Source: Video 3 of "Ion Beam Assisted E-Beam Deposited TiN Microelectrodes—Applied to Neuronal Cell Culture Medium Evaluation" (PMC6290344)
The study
The authors make microelectrode arrays with a new titanium nitride coating method and culture neuronal networks derived from human embryonic stem cells (line Regea 08/023) on them and on control surfaces, comparing two media: neural differentiation medium (NDM) and BrainPhys (BPH).

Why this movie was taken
It is one of three control time-lapses (NDM on plastic, BPH on plastic, BPH on a coverslip). This is the coverslip in BPH, as the printed label says. Neurospheres pre-differentiated for 8 weeks were cut into small aggregates and plated on laminin; the medium was gradually switched to BPH during the first week. Filming in a Cell-IQ system began 10 days after plating and covered 26 h, with one image per hour. Single panel, unstained, greyscale transmitted light (looks like phase contrast), no fluorescent marker. Each image is repeated over many movie frames. No readable clock or scale bar; a black box covers the lower right corner.

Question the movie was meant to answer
How do the cells and the network they form on a coverslip in BPH behave over about a day?

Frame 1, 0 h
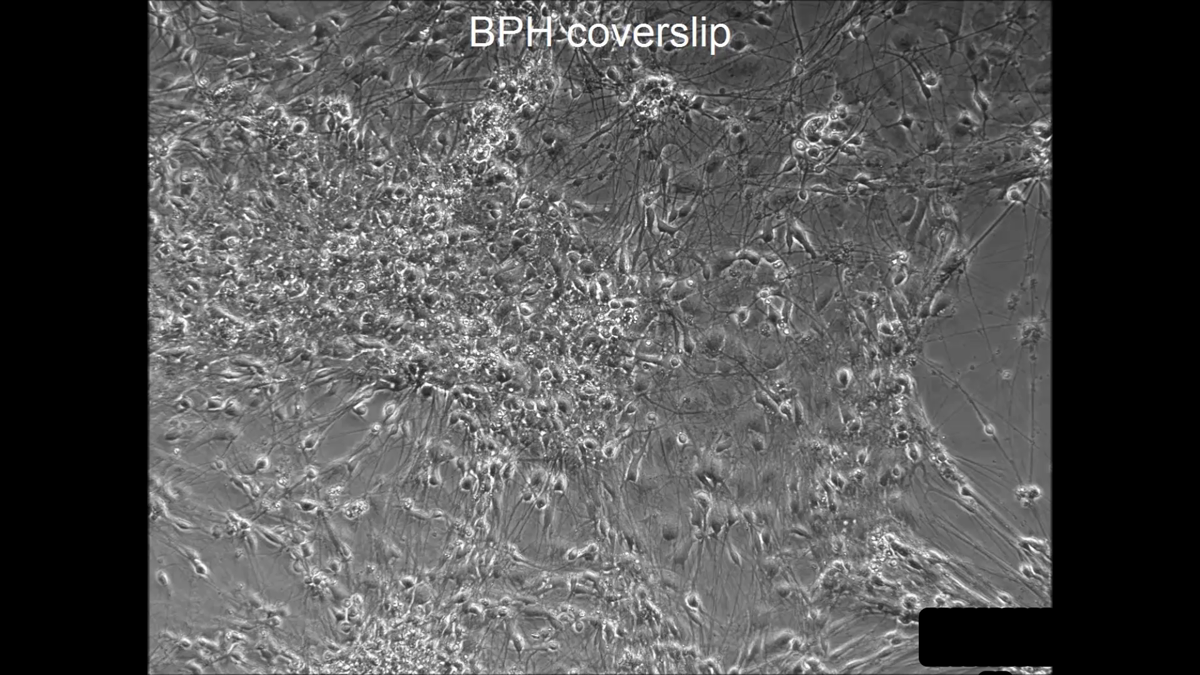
These human stem cell-derived neural cells are wiring themselves into a network ten days after small neurosphere pieces were plated. Cells leave such aggregates along laminin, which they grip through integrins, while growth cones extend neurites that fasciculate, make synapses and pull on whatever they join. Cultures of this kind usually mix neurons with astrocytes and remaining progenitors; without markers, shape only hints at identity. BrainPhys was designed with ion and nutrient levels closer to brain fluid, to support neuronal firing and synaptic function. Phase contrast cannot show firing, so this day of filming tests whether cells stay attached, migrate, keep their connections and survive.

The network is already well spread. Somata crowd into a thick mat, probably the remains of a plated aggregate, and cells and neurites radiate from its lower edge. Elsewhere, small phase-bright cell clusters are linked by dense neurites, and straight, apparently taut cables cross a nearly cell-free gap at one side, suggesting tension between anchored groups. Broader, flatter cells between the neurites may be glia or progenitors. Bright granules pepper the mat: probably debris from dying cells, perhaps mixed with vesicles in living ones. One frame cannot say whether that death is ongoing or left from cutting and plating.

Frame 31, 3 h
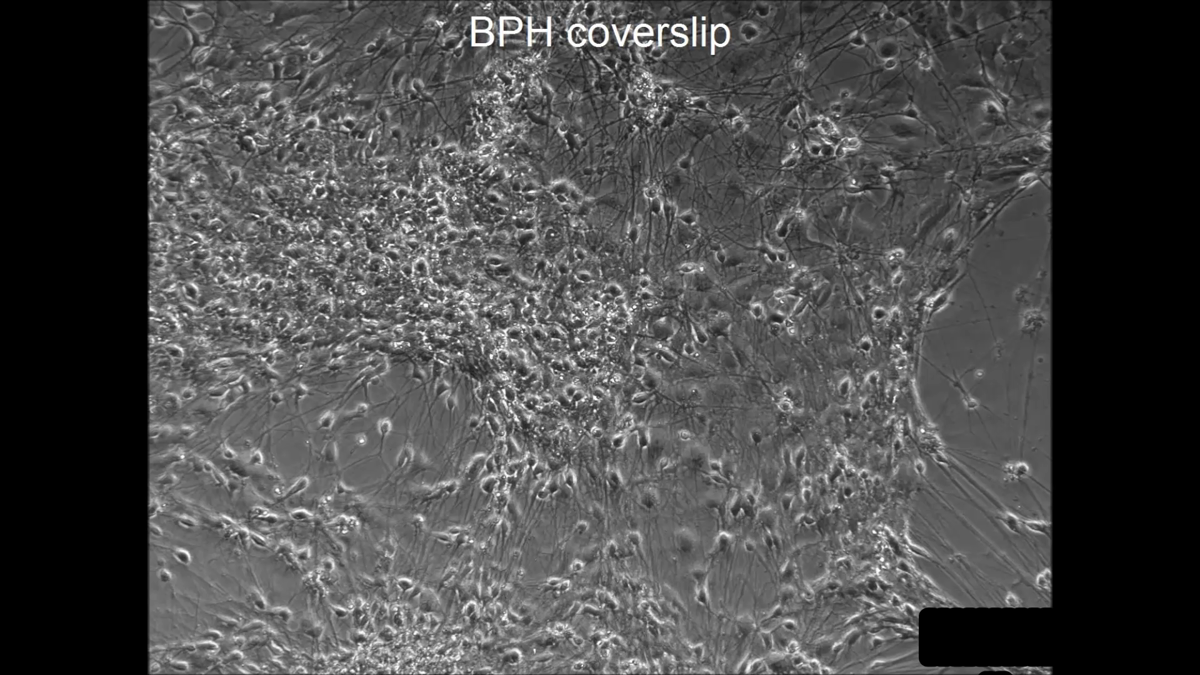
The network is pulling itself into fewer, denser groups within three hours, so tension is now remodelling it visibly. Below the mat, the fan of neurites and cells thins, and the cell-poor space widens sideways as the mat's lower margin draws into a concave arch. Elongated cells and fibres line up along this arch. The edge facing the other gap also becomes a smoother curve, and cells strung along its lower cables end up gathered closer to the sheet. Two cell groups suspended in that gap shift toward the sheet, in keeping with pulling through their cables.

Actomyosin contraction in flat cells and neurites, working against patchy laminin adhesion, probably drives this; a concave edge is what a sheet under tension between anchor points adopts. Active migration could add to it, and slight field drift complicates small displacements. Several cells remain in the opened space, still held by thin processes, so attachment is loosening only locally. Mat granules look somewhat duller, but focus may explain that; no wave of death is evident.

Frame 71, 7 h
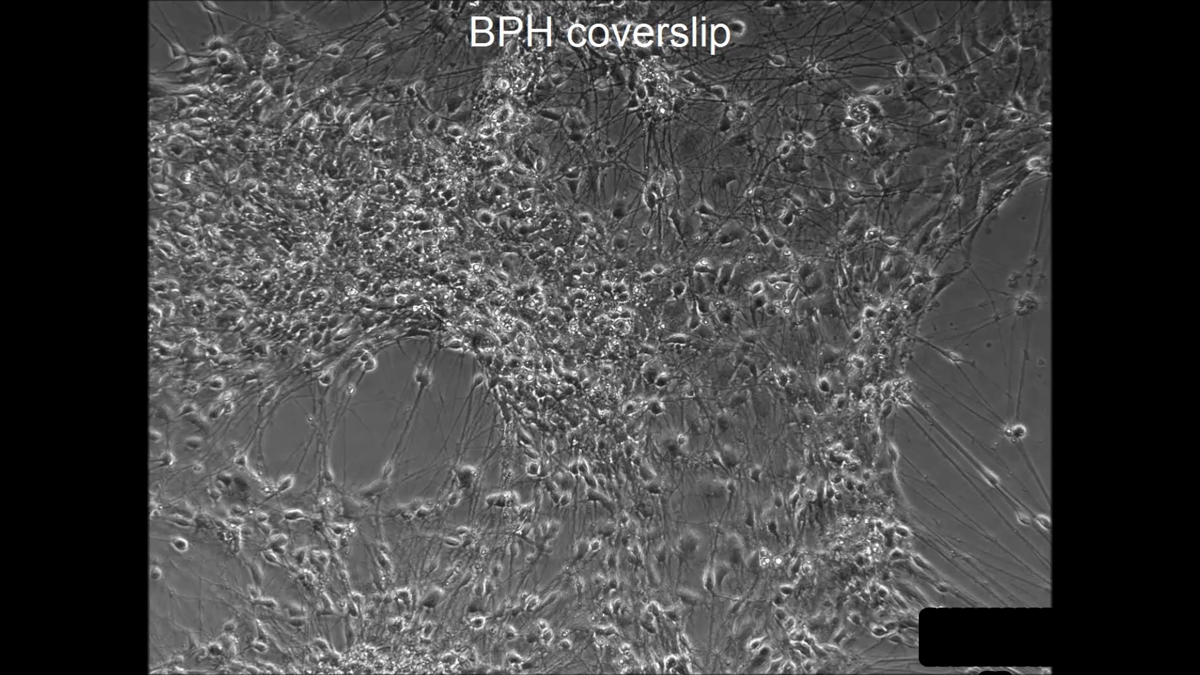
The network keeps contracting, and the neurites below the mat are now bundling. At 3 h this space held a loose mesh with scattered somata. By 7 h it is almost bare, rounded by the mat's arch and crossed by a few straight cables, with most remaining somata on cables or at the margins. In explant cultures, axon shafts zip together where adhesion between them, for instance through NCAM or L1, wins over the tension in them, which favours unzipping (PMC5478281); the same balance, helped by anchors drawing together, probably acts here. Straightness shows that the bundles carry some load. Cells could be dragged along or migrate on these cables; hourly images cannot separate the two.

The same happens at the other gap: a node of converging cables draws into the sheet, and the margin below it retreats into a new concave curve. A loose cell group in the upper network compacts into a rounder cluster, as expected when cell-cell adhesion wins over spreading. The lower left barely moves, so drift cannot explain this.

Mat granules are bright again, so their earlier dulling was probably focus. Connections largely hold, with no clear wave of death.

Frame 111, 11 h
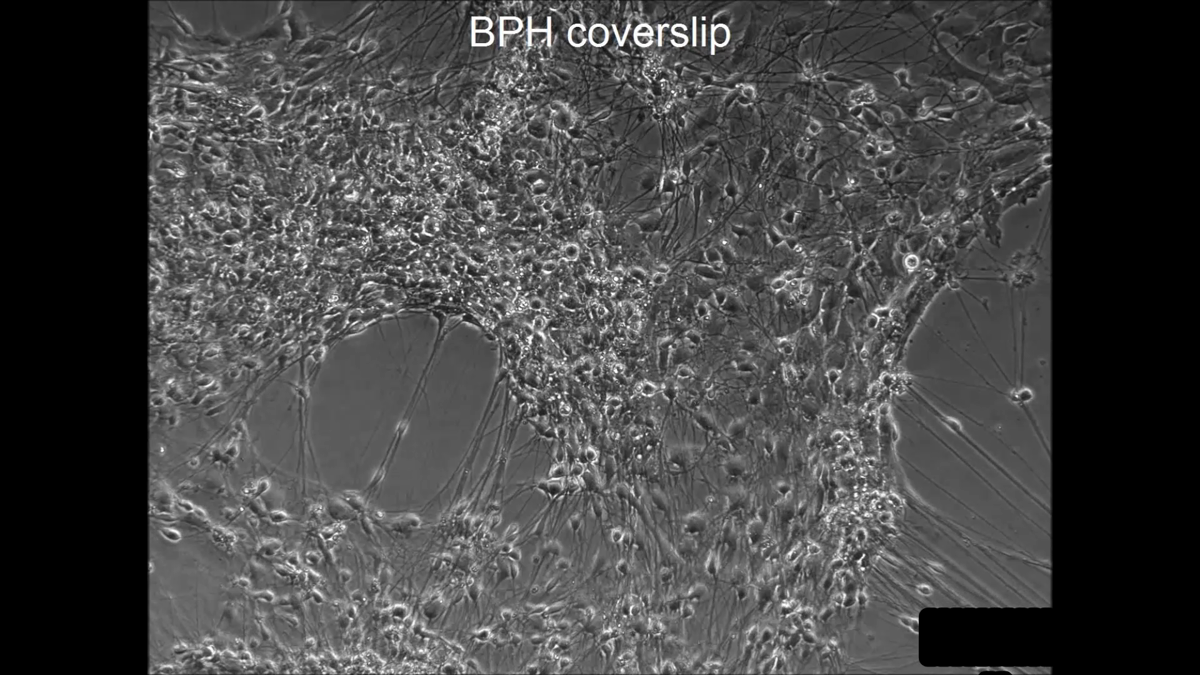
The contraction now strips cells off their neurites. The tongue of cells between the two gaps draws up toward the mat and packs into a tight clump beside the arch, and below it a fan of nearly parallel neurites is left exposed. The fibres hold while the somata gather, so they probably carry the tension between this clump and the cells below. The arch retreats further, and only a few thick cables cross the space.

Two somata sit on the central cable, and both shift away from the mat by 11 h while the mat edge retreats. They are therefore not simply being hauled in by the mat. They do not move in step: at first only the lower one advances while the upper one hardly moves, then both move together. Unequal movement on one cable favours migration for at least one of them, although a pull from the opposite anchor on separate fibres within the bundle remains possible.

Along the other gap, cells condense into a granular column and the suspended groups travel with the retreating margin. A newly rounded, bright cell near this edge could be dividing, detaching or dying. Most connections survive, with no widespread rounding or fragmentation.

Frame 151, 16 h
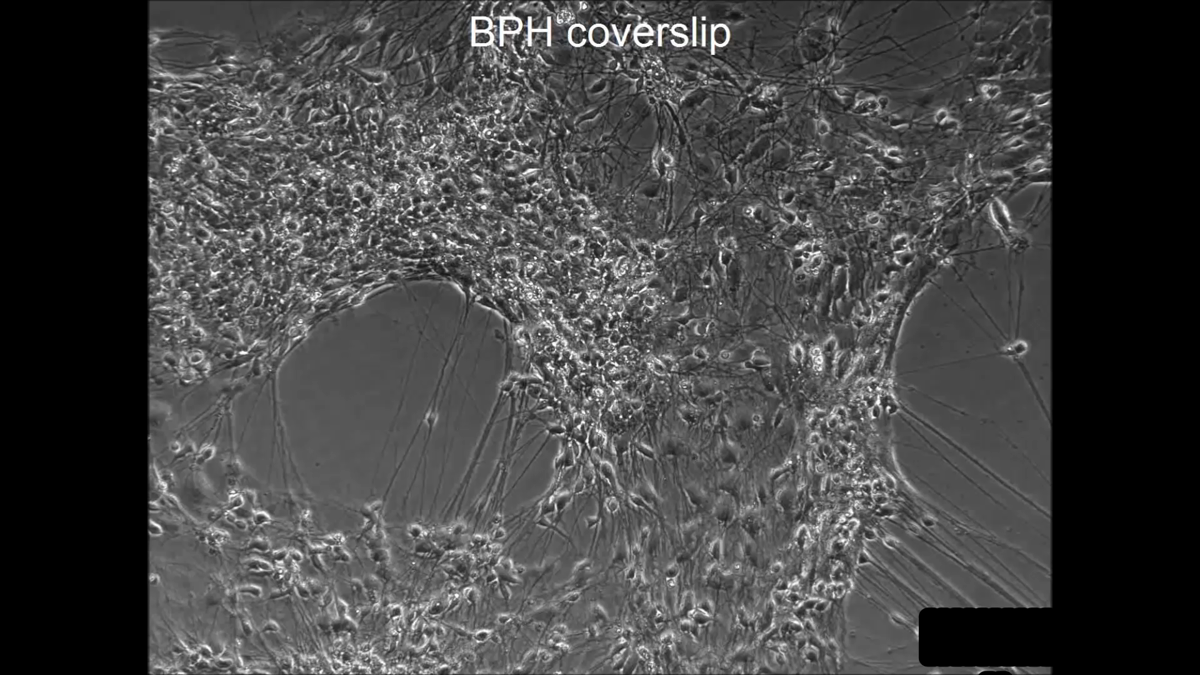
The network is separating into dense strands as cells crowd together from both sides. Cells along the outer gap pack into a compact column, the tongue below the mat stays tightly clumped, and between them the flatter, broader cells are left more exposed under a sparse web of neurites. The flat cells probably grip laminin more strongly, while neurons slide off onto each other and their fibres.

The mat's arch keeps retreating, with its side margin giving way mostly between 14 and 15 h. Such a jump suggests adhesions failing under accumulated load rather than steady crawling. The central cable now resolves into several strands with separate roots on the arch, so bundling is not one-way: pulling can unzip axon bundles in explant cultures (PMC5478281), and shifting anchors may do so here. One soma remains on this cable; the lower one has gone into the opposite margin or left. In the outer gap, a suspended soma and the node above it travel together toward the sheet, and the soma closes in only slightly, so most of its movement follows the pull on the node.

The rounded cell near that margin looks two-lobed by 13 h, two bright bodies sit there at 15 h, and by 16 h two ordinary dark-bodied cells lie at the same place. This fits a division, but hourly images cannot confirm it. Deeper in the column, a separate stack of bright granular bodies appears at 16 h, probably a dying cell. Most connections hold, without widespread death.

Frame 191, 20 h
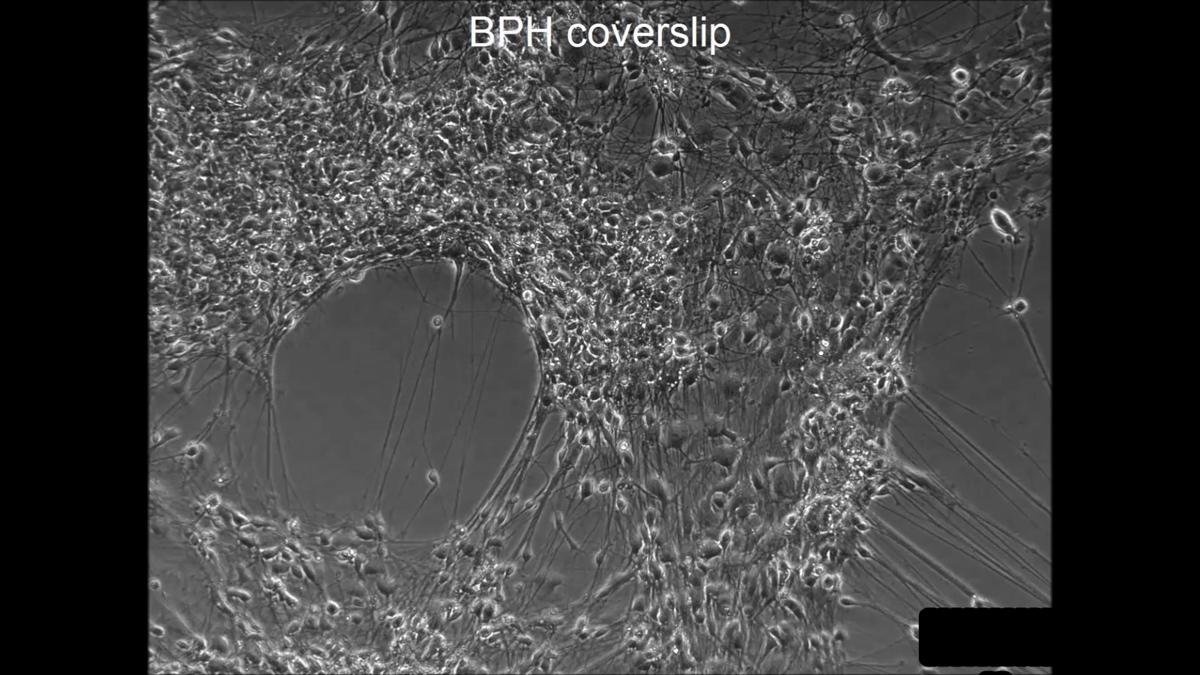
Tension is rounding the network's holes and drawing more somata toward the mat. The gap below the arch becomes nearly circular by 19 h as its side and lower margins retreat, then widens only slightly by 20 h. Neurite cables now run along its lower flank, where they bordered a separate pocket at 16–17 h. A smooth, round margin suggests that line tension is balanced around the opening, probably by actomyosin in edge cells and bundled fibres.

The tongue retracts further, leaving longer, parallel neurites over the flat cells, which stay spread. These fibres probably align with the load between mat and lower cells. The cable soma again moves away from the mat and clearly outpaces the lower margin, shortening its distance to it by roughly a third. The retreating margin alone therefore does not carry it; it probably migrates or is drawn in by a shortening fibre. In the outer gap, the suspended soma and its node keep travelling together toward the sheet at almost constant spacing, so the whole chain is being hauled in.

The granular bodies inside the outer column shrink without spreading, favouring a dying cell. At that gap's upper edge, a flat cell had already drawn up into a bright spindle by 16 h and stays so, as expected when a cell loses its grip. A small rounded cell lies in the central gap at 20 h; a similar one sat just inside the arch at 19 h, so it may have come from there. Most cells and connections persist.

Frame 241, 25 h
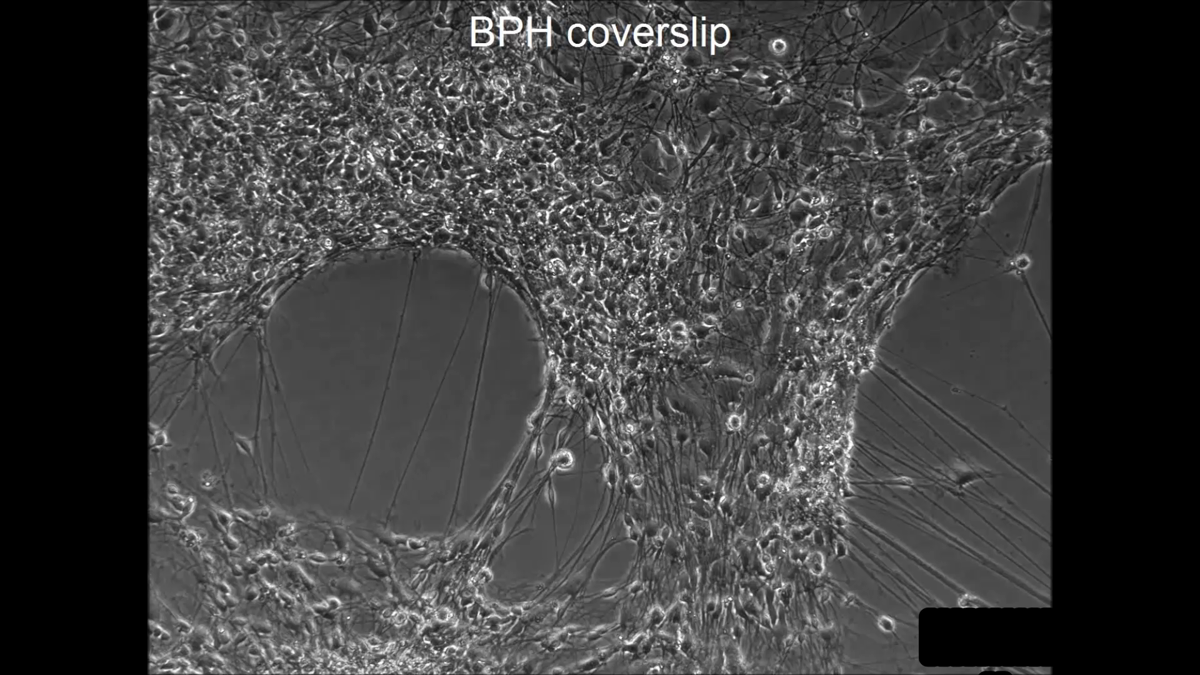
Contraction is now opening a second hole and pulling a cell-rich edge off its anchor. Beside the tongue, the sparse pocket has cleared into a smooth-edged opening, bordered by curved neurite bundles that converge at a narrow neck of packed cells. Its rounded margins suggest the same line tension that shaped the central gap. On the central gap's far flank another side pocket widens, and the cables separating the two begin to splay.

Along the outer gap, the pointed margin where cables converged gives way between about 22 and 23 h and becomes smoother. A flat cell that had been stretched out from this point lets go, draws up into a compact body and ends farther out on the cables, while a slender cell stays between it and the sheet. This fast loss of the point suggests local adhesion failure; the cables probably held both cells.

The cable soma reverses abruptly toward the mat by 22 h, stops there at 23 h, and is no longer recognisable on the cables at 25 h. Its fibre, kinked toward the lower margin at 20–21 h, no longer runs that way, so a lower attachment probably let go and the cell recoiled; active migration is the alternative. The rounded cell in the gap moves freely and disappears by 23 h, probably loose. The bright spindle cell at the outer edge becomes a cluster of granular lobes at 21 h and then leaves that place, probably dying or detaching. Another bright, round cell appears beside the second opening, but most of the network survives.

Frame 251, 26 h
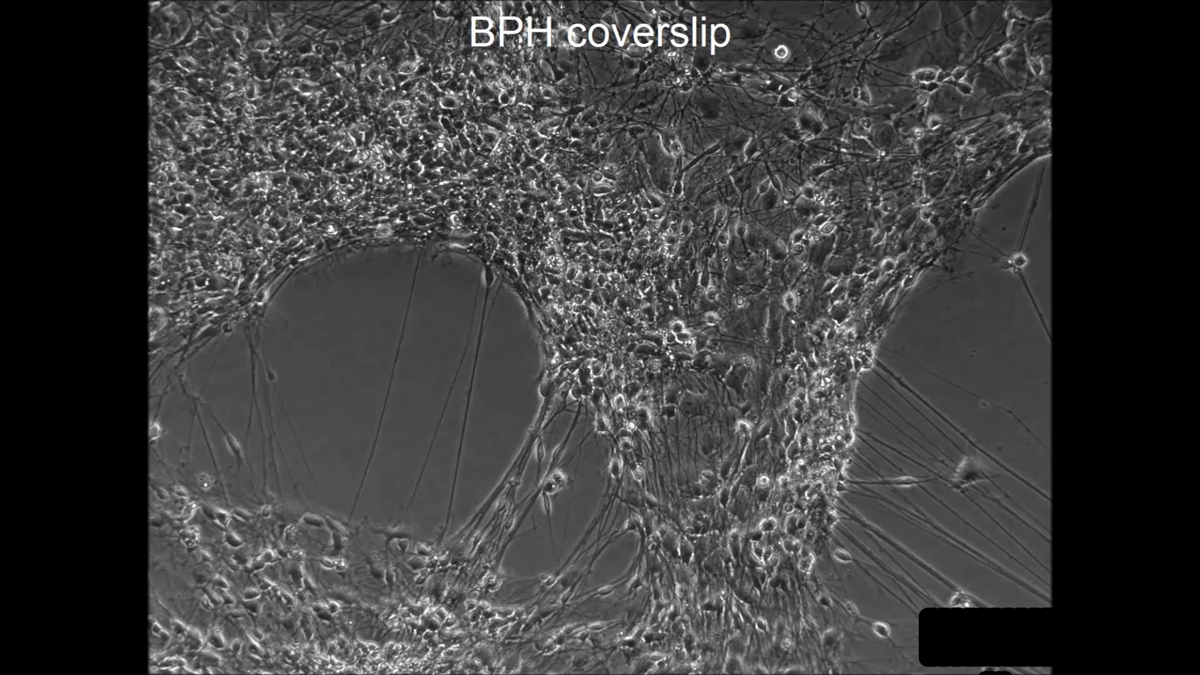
The network keeps sorting into strands in this last hour, and its openings are still creeping wider. The central gap keeps its rounded outline and its taut cables, but the arch retreats a little more and the bare area grows by about 5%, so tension still slightly exceeds adhesion there. On its far flank the side pocket also widens, and the cables that separated it from the gap now stand apart as single strands rather than a firm border. Between the tongue and the outer column, flat cells remain exposed under long parallel neurites; this sheet could be heading toward the fate of the cleared pocket. The column's lower margin draws back slightly, leaving an elongated cell just outside it, while the stranded cell still holds to its cables.

The bright round cell beside the second opening becomes an irregular body with two dark centres and a granular rim. It could be two daughter cells after division or a blebbing, dying cell.

Over 26 h, cells on this coverslip clump and their neurites bundle, while most survive and stay linked. Whether they fire or have functional synapses, phase contrast cannot tell.

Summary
Ten days after plating, these stem cell-derived neural cells form a network held between contractile tension, probably actomyosin-driven, and grip on laminin. Where cell-cell adhesion wins, cells clump, neurites bundle and bare substrate opens. At 0 h a dense mat sends a fan of cells and neurites across a partly covered space. By 3 h its lower edge draws into an arch, and by 7 h the space beneath is almost bare, crossed by straight cables. By 11 h the tongue of cells beside it packs toward the mat, exposing parallel neurites. By 16 h cells condense into a column along the outer gap, with flatter cells exposed between column and tongue. The central gap is nearly circular by 19–20 h. A pointed outer margin gives way between 22 and 23 h, and a second opening has cleared by 25 h. At 26 h the gaps are still widening slowly. Smooth, cell-free substrate rises from about 5% to 21% of the field. Most cells and connections persist, despite some rounded cells that may be dividing, detaching or dying.

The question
The movie answers this partly. It clearly shows the structural behaviour: on a coverslip in BPH, the network stays alive and connected but does not stay evenly spread. It contracts into dense cell groups joined by neurite bundles. Frames at 0, 7, 16 and 20 h show the central gap opening and rounding; 20 and 26 h show the second opening appear. Survival is judged only from shape, without a viability marker. Firing, synapses and cell identity are invisible. The two plastic controls behave differently: the BPH field stays covered by a dense mat and opens no large gap, while in the sparser NDM field two cell clusters draw together without rounded holes forming in a sheet. BPH alone therefore need not cause the gaps, but one field per condition, with different starting densities, cannot separate coverslip, laminin coating, density and medium. That needs a coverslip in NDM, matched densities and replicates.

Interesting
First, the gaps acquire smooth, rounded margins (7–20 h), suggesting line tension in edge cells and fibres. I am fairly confident of tension, less so of its source. Laser-cutting the margin and measuring recoil, with and without blebbistatin, would test it. Cables need a separate test: in olfactory explants blebbistatin stopped axon networks coarsening without a visible effect on axon tension (PMC5478281). Varying laminin density would test adhesion.

Second, somata gather while parallel neurites and flat cells stay behind (11–26 h). Flat cells, perhaps glia or progenitors, may grip laminin more strongly than neurons. Cultured hippocampal neurons also gather into clusters linked by straight, apparently tense neurite bundles (PMC3222678). The sorting is clear here, the identities are guesses. Staining for MAP2, GFAP and nestin after filming, plus integrin blocking, would help.

Third, a soma on a central cable moves away from the mat between 16 and 20 h, faster than the lower margin retreats, then jumps back by 22 h as its lower fibre changes course. It may migrate along the cable and then recoil when an attachment fails; I am unsure, since images are hourly and this is one cell. Sparse nuclear labelling, marks on the cable and imaging every few minutes would separate movement on the cable from movement with it.

